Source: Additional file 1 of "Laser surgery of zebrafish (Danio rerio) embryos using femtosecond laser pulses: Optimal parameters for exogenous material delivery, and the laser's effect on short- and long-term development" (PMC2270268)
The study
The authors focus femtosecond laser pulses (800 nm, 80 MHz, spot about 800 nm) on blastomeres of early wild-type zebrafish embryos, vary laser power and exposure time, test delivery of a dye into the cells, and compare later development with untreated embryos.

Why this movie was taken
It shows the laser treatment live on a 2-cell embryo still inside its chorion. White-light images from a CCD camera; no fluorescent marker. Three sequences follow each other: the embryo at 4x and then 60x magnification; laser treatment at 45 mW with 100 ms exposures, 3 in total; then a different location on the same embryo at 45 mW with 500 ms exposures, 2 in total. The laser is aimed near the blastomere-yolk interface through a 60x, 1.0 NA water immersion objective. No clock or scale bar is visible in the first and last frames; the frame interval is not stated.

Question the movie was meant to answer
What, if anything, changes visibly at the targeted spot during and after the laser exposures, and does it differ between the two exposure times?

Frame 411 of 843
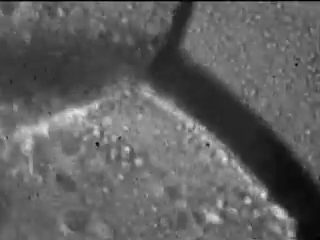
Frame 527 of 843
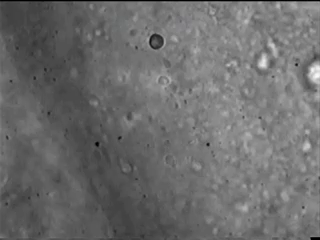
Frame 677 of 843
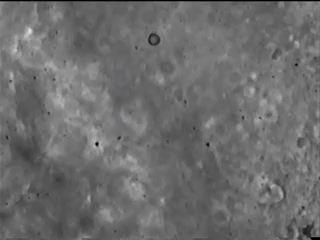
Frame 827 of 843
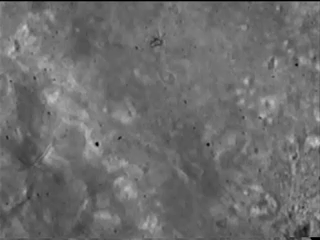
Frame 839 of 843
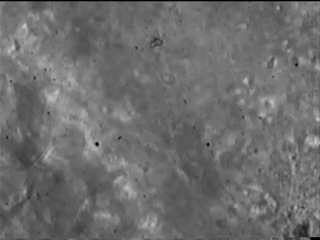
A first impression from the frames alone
The crumpled mark may be the collapsed shell of a coated bubble that relaxes back toward the laser focus. Seen: a small dark projection sits on the bubble's edge by frames 719-743, and the bubble interior looks mottled. At frame 767 crumpled material lies beside the smaller, still round bubble. By frame 791 the mark is a loose, looped shape, and by frames 815-839 it is more compact and closer to the bubble's former centre. Known: proteins and lipids adsorb to gas surfaces, can slow gas loss, and can buckle into debris. Inference: yolk protein or membrane lipid may have coated the bubble, or heated cytoplasm coagulated beside it. The movement back toward the focus could be elastic recoil of cytoplasm the bubble had pushed aside. This is a more specific alternative to torn membrane. The bubble's roundness while the debris sits outside it argues against a complete shell.

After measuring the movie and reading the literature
Laser scar partly predates bubble collapse
In one laser event in a zebrafish embryo, part of the crumpled mark left by the last bubble was already visible before that bubble shrank, and the mark later drifted away from the laser spot with the nearby cytoplasm, so it is better read as a laser scar than as the bubble's collapsed coat springing back.

The last laser exposure leaves a small crumpled mark in the embryo. Is it the collapsed coat of the gas bubble, springing back to the laser focus? The decisive tests, a membrane or protein label and a protein-free control, cannot be run on this movie, and the mark's core is hidden behind the bubble until about frame 755. What can be measured does not support the reading.

A faint residue already lay at the spot after the previous exposure. The last exposure produced a saturated flash (frame 709) with irregular material projecting there. This was seen in 1 of 5 exposures, though alternate frames are missing. By 717-719, with the bubble near full size, the projection outside it already resembled its later form: correlation 0.90-0.92, above every off-target value (maximum 0.77). The same test on the other three residue-leaving exposures was weakly positive in two and uninformative in one. So a projection that predates shrinkage is clear in 1 of 4. The core's similarity was poor before frame 763: uncovering is the simpler account, but formation during shrinkage is not excluded for that part.

The late movement goes the wrong way. Between 793 and 837 the core moved from 2.5 to 6.6 pixels from the flash centroid and came no closer to the former bubble centre. The surroundings expanded slightly instead of closing in, and a synthetic contraction was recovered. The nearest 38 tissue patches moved down a median 2.3 pixels, and 18% moved at least 3.5, against 4.0 for the core. Own motion of the core is therefore only suggestive. Compaction is mostly the arm approaching a core of constant area; the arm's late match is weak. A pale outline beside the mark disappears by 817, but a small whole-field change occurs at 811-815.

Bubble shrinkage does not settle the coat question. R squared fell nearly linearly in four bubbles, slowing most in the last one, where attached debris confounds the radius. Proteins extend the life of such bubbles (PMC9643501), and wax-coated bubbles leave fragments when they dissolve (PMC8793140), so a coat contributing some debris remains possible.

The paper prints this mark in Figure 7d as 'surface scarring'; Figures 1 to 5 add nothing on its dynamics. The larva movie cannot test it. What remains is a published scar, part of which predates bubble shrinkage in one clear event. Whether it is membrane or coagulated cytoplasm is untested.

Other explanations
1) Collapsed protein/lipid shell (about 12%). For: fs-laser bubbles in protein solution are surface-stabilised (PMC9643501); coated bubbles can leave interfacial fragments on dissolving (PMC8793140); last bubble's R^2 decline slowed most (-2.41 to -1.53 px^2/frame); core appears only as the bubble shrinks. Against: projection outside the bubble before shrinkage (1 clear event); bubble stays round, whereas the wax-coated bubbles were non-spherical; no arrest. R^2 was near-linear in the 4 longer-lived bubbles (r^2 0.98-0.99). Attached debris confounds the late radius, so this is not a decisive test. A coat contributing part of the core is not excluded.
2) Recoil towards the focus (under 5%). 1 of 1 event moved away, before and after drift correction; annulus strain +0.031 +/- 0.004 (expansion), while the same code recovered -0.049 for an imposed -0.05. Relies on the flash marking the focus. Relaxation in another direction remains possible.
3) Torn or folded membrane (about a quarter, overlapping with 'scar'): cannot be separated in bright field.
4) Local tissue drift explains all of the core's late movement (about 35%): 18% of the nearest patches moved as far.
5) Focus or small stage change making it look compact (about 15% contribution): whole-field differences rise at 811-815, sharpness flat.

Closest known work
Nearest: PMC2270268 (opened): same movie and mark, called surface scarring. Left as new: only the timing detail and the single late settling event.
PMC9643501 (opened): fs-laser bubble lifetimes 167 ms in PBS, 2.04 s in DMEM, 26.2 s in PBS-BSA, attributed to a protein surface layer; outside cells, no crumpled remnant in passages read.
PMC8793140 (opened by keyword): dissolving wax-crystal-coated bubbles in oil leave layer fragments; radius about 100 um, 10^3-10^4 s, non-spherical. Shows the shell idea is physically known, in a very different system.
PMC8534476 (opened by keyword): review; long-lasting 4-8 um vapour bubble in fs-laser blastomere fusion; no shell debris in passages returned.
PMC5501608, PMC10955835: not opened, search abstracts only; buckling of lipid-coated microbubbles.

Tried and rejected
Recoil to the focus: wrong direction. Isotropic contraction: not present, with a working positive control. Clear own motion of the core: weakened once the nearest 38 tissue patches were measured. Early-formed projection as a general rule: clear in only 1 of 4. Automatic circle fit of the outline failed, locking onto the dark core; only the radial profile is used. Coat test by R^2 dissolution curves: inconclusive. Phase correlation on the right-hand region jumped between tissue and fixed dust, so masked block tracking was used. Searches found no direct report of a collapsed protein skin from a laser bubble in an embryo. Not possible here: membrane/protein labels, high-speed imaging, buffer controls.

